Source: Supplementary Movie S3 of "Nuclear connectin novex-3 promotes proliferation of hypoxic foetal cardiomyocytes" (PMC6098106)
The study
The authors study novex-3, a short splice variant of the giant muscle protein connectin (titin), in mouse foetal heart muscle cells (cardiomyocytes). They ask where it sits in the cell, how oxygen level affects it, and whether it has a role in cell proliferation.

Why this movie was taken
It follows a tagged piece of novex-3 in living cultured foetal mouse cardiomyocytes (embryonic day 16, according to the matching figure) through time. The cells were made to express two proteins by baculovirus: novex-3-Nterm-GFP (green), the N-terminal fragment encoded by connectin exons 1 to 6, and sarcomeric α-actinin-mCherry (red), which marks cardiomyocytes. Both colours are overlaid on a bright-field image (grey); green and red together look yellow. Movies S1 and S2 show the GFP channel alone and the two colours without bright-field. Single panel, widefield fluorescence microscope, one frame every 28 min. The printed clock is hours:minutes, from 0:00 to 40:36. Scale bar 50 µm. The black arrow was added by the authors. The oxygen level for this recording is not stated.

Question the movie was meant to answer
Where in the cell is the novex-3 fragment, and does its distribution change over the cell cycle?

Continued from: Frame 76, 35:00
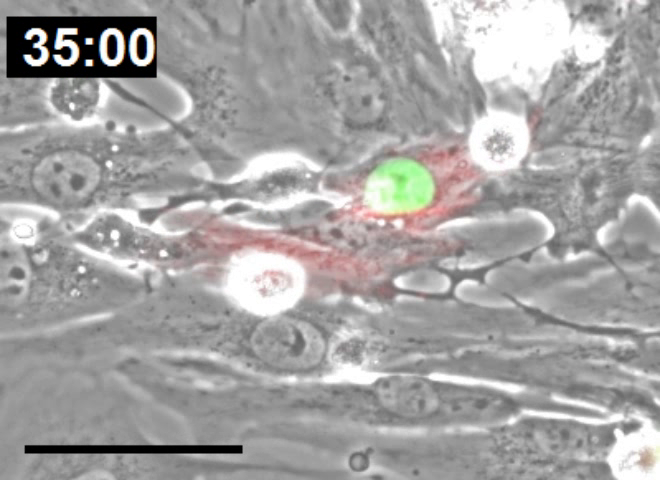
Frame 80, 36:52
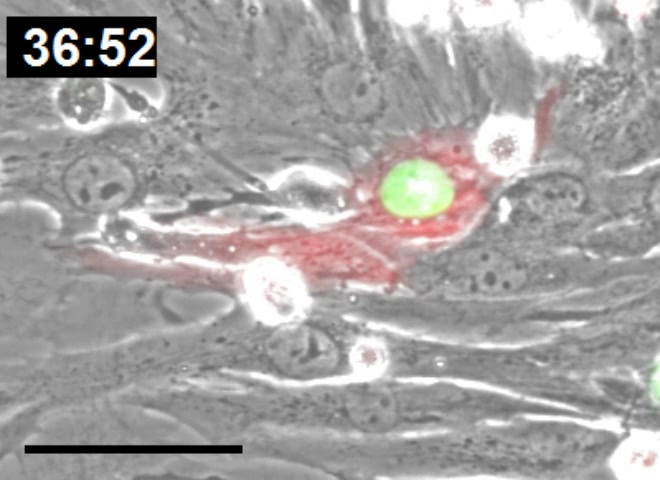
The cardiomyocyte gathers its body around an intact nucleus that still holds the novex-3 fragment, with no visible spill into the cytoplasm. α-Actinin intensifies around the nucleus, densest below it, and by 36:24-36:52 a bright phase edge bounds that side. The cell is probably thickening as it shortens, which could precede mitotic rounding but also fits the earlier loss of adhesion. The bright patch inside the nucleus comes from the bright-field image: GFP there is slightly reduced, so it is neither extra fragment nor evidence of condensed chromatin.

Sarcomeres remain. Rows of cross-bands wrap both sides of the nucleus at 35:56 and 36:24; at 36:52 the labelled cell is out of focus, so their state there cannot be judged. The lower strip is joined to the perinuclear α-actinin at 35:56, so it is probably the cardiomyocyte's own process. It gains a sharp border and extends a thin tip under the elongated neighbour from 35:56, carrying dots and fibres but few regular bands.

The granular zone between the α-actinin regions now looks like another cell: an unlabelled nucleus with dark nucleoli moves out from there by 35:28 and settles beside the blunt end, as unlabelled cytoplasm quickly closes the gaps.

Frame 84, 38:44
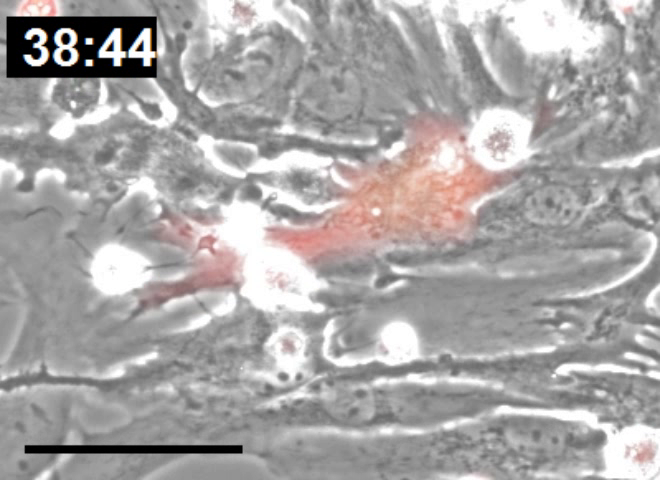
The cardiomyocyte has probably entered mitosis: its nuclear novex-3 fragment disperses through the cell within one frame interval. Up to 38:16 the nucleus remains intact, becoming rounder with more even GFP. By 38:44 no nuclear outline or separate GFP pool remains, and weaker GFP mixes with α-actinin-mCherry throughout the cell body. Nuclear envelope breakdown explains this speed and dilution best, since it removes the barrier that confined the fragment. It also suggests the fragment is not mostly bound tightly to chromatin. Envelope rupture or early cell death remains possible, because condensed chromosomes and a spindle are not resolved.

The sarcomeres appear to go at about the same time. Regular bands no longer surround the nucleus at 38:16, although a bar along the lower margin is fairly sharp; the frames from 37:20 to 37:48, and again 38:44, are too blurred to judge. In rat cardiomyocytes, α-actinin begins to leave the Z-discs at the end of prophase, as the envelope starts to break down [PMC4467976]. The mixed signal extends into the lower strip, confirming it as the cardiomyocyte's own process. Its far end splits into narrowing branches, consistent with retraction that leaves some adhesions behind. The body stays spread.

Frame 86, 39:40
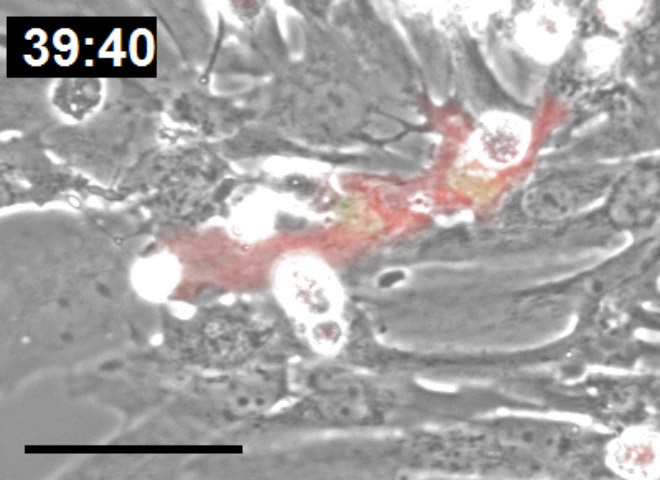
The cardiomyocyte has gone through mitosis: the single nuclear pool of novex-3 fragment that dispersed at 38:44 has become two. At 39:12 the fragment is still spread through the cell, but two gaps about 21 µm apart are low in both GFP and mCherry. They are probably the separated chromosome masses of anaphase or telophase, which would mean the fragment does not coat mitotic chromosomes. By 39:40 GFP outweighs mCherry in two patches about 28 µm apart, most likely daughter nuclei whose envelopes have reformed and are re-importing the fragment. This strongly supports envelope breakdown over rupture or death, and dates nuclear loss and reassembly to within about 84 minutes.

The sarcomeres are dismantled: at 39:12, in a frame sharp enough to show fine processes, α-actinin is intense and mottled without bands. At 39:40 blur prevents judgement.

The cell never rounds fully. By 39:40 its branched tip fills back into a broad sheet and two α-actinin arms extend around the rounded neighbour, as in postmitotic respreading. Bright notches lie between the nuclei and could mark a cleavage furrow, but α-actinin still bridges them, so cytokinesis is unproven. Binucleation remains possible, though in mice it arises mainly after birth [PMC4467976].

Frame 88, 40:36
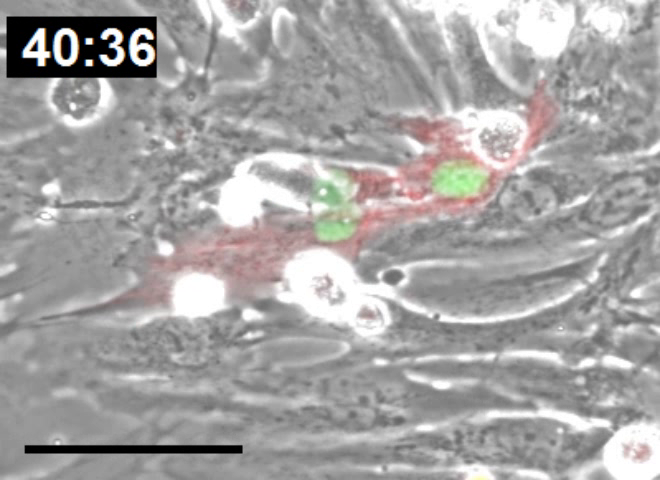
The daughter nuclei are rebuilding their novex-3 fragment pools: GFP, still faint and mixed with mCherry at 39:40, clearly dominates both by 40:08. By 40:36 it has risen slightly further in the nucleus beside the rounded neighbour, but not in the other. Import through reformed envelopes probably drives this. The nucleus beside the rounded neighbour is a smooth oval. The other is oblique at 40:08, then two-lobed by 40:36, with a band of weaker GFP between the lobes. An α-actinin strand and a bright edge cross there, so an overlying strand may divide one nucleus visually, but a lobed nucleus or a segregation error is possible.

Sarcomeres are returning as the cell respreads. At 40:36 regular cross-bands run between the two nuclei and around the smooth one, while the tapering far end carries mainly dots and fibres. Rat cardiomyocytes likewise start reassembling α-actinin in late telophase [PMC4467976]. A sharp α-actinin line now lies across the bridge between the nuclei, perhaps a new cell border, but labelled strands still pass around a pale gap, so cytokinesis remains unproven.

Across the movie, the fragment is nuclear in interphase, disperses in mitosis and returns within about two hours. This is one cell, and whole novex-3 may behave differently; localisation alone does not show that it drives proliferation.

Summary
The arrowed foetal cardiomyocyte holds the novex-3 fragment in its nucleus while its adhesions remodel and its sarcomeres persist. From 0:00 to 38:16 it keeps one intact nucleus that tilts, shifts and, from about 26:36 to 34:32, enlarges in projected area by roughly a fifth. It shows no visible leak of GFP into the cytoplasm. α-Actinin bundles at the broad end turn over within hours. Regularly spaced α-actinin dots and cross-bands, about 2 µm apart and probably Z-discs, flank the nucleus in well-focused frames from early on until 36:24; the even hazes between are focus effects. At 35:00 the cell retracts abruptly, then thickens around its nucleus.

By 38:44 the nuclear pool is gone and the fragment is mixed through the cell, most likely because the nuclear envelope broke down. At 39:12 α-actinin is mottled without bands, and two gaps in both labels probably mark separated chromosomes. At 39:40 two GFP patches appear, probably daughter nuclei re-importing the fragment; by 40:36 GFP dominates both and cross-bands have returned. Labelled strands still connect the nuclear regions, so completed cytokinesis is unproven.

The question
In this cell the fragment is mainly nuclear in interphase (0:00-38:16), spreads through the cell in probable mitosis (38:44 and 39:12) without marking a spindle or chromosomes, and returns to two nuclei afterwards (39:40-40:36). So its distribution does change with the cell cycle, and the movie shows this clearly for one division. It answers the broader question partly. G1, S and G2 cannot be told apart without a cycle marker, and a Z-disc pool much fainter than the nuclear one could go undetected. The tagged, overexpressed fragment may not mimic whole novex-3. Nuclear localisation also does not show that it drives proliferation, and with no stated oxygen level or comparison, the movie says nothing about oxygen.

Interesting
First, sarcomeres last almost until division and recover quickly. Bands are clear at 36:24, no longer resolved around the nucleus at 38:16, absent at 39:12, and back by 40:36. This fits rat cardiomyocytes, where α-actinin disassembles from late prophase and reassembles from late telophase [PMC4467976]. Confidence is moderate to high for loss and return, lower for the exact start, because several frames are out of focus. Confocal imaging every few minutes with a chromatin marker would set the order.

Second, the cell apparently divides its nucleus without fully rounding, and labelled strands still join the two nuclear regions at 40:36, where one nucleus looks two-lobed and an α-actinin line lies across the bridge. This could mean late cytokinesis, binucleation or a segregation error; an overlying strand could also explain the lobes. Confidence is high for two nuclear regions, low for the outcome. Longer imaging with histone, membrane and midbody markers would decide.

Third, the fragment seems not to favour nucleoli or mitotic chromosomes. Phase-dark patches in the interphase nucleus have no extra GFP and sometimes less (17:44, 26:36, 35:00), and GFP is low in the two gaps at 39:12. It may be a mainly soluble nuclear pool. Confidence is moderate for the nucleoli and lower for the chromosomes, which are unlabelled. Confocal imaging with fibrillarin and histone markers, photobleaching recovery, and staining of endogenous novex-3 would test it.

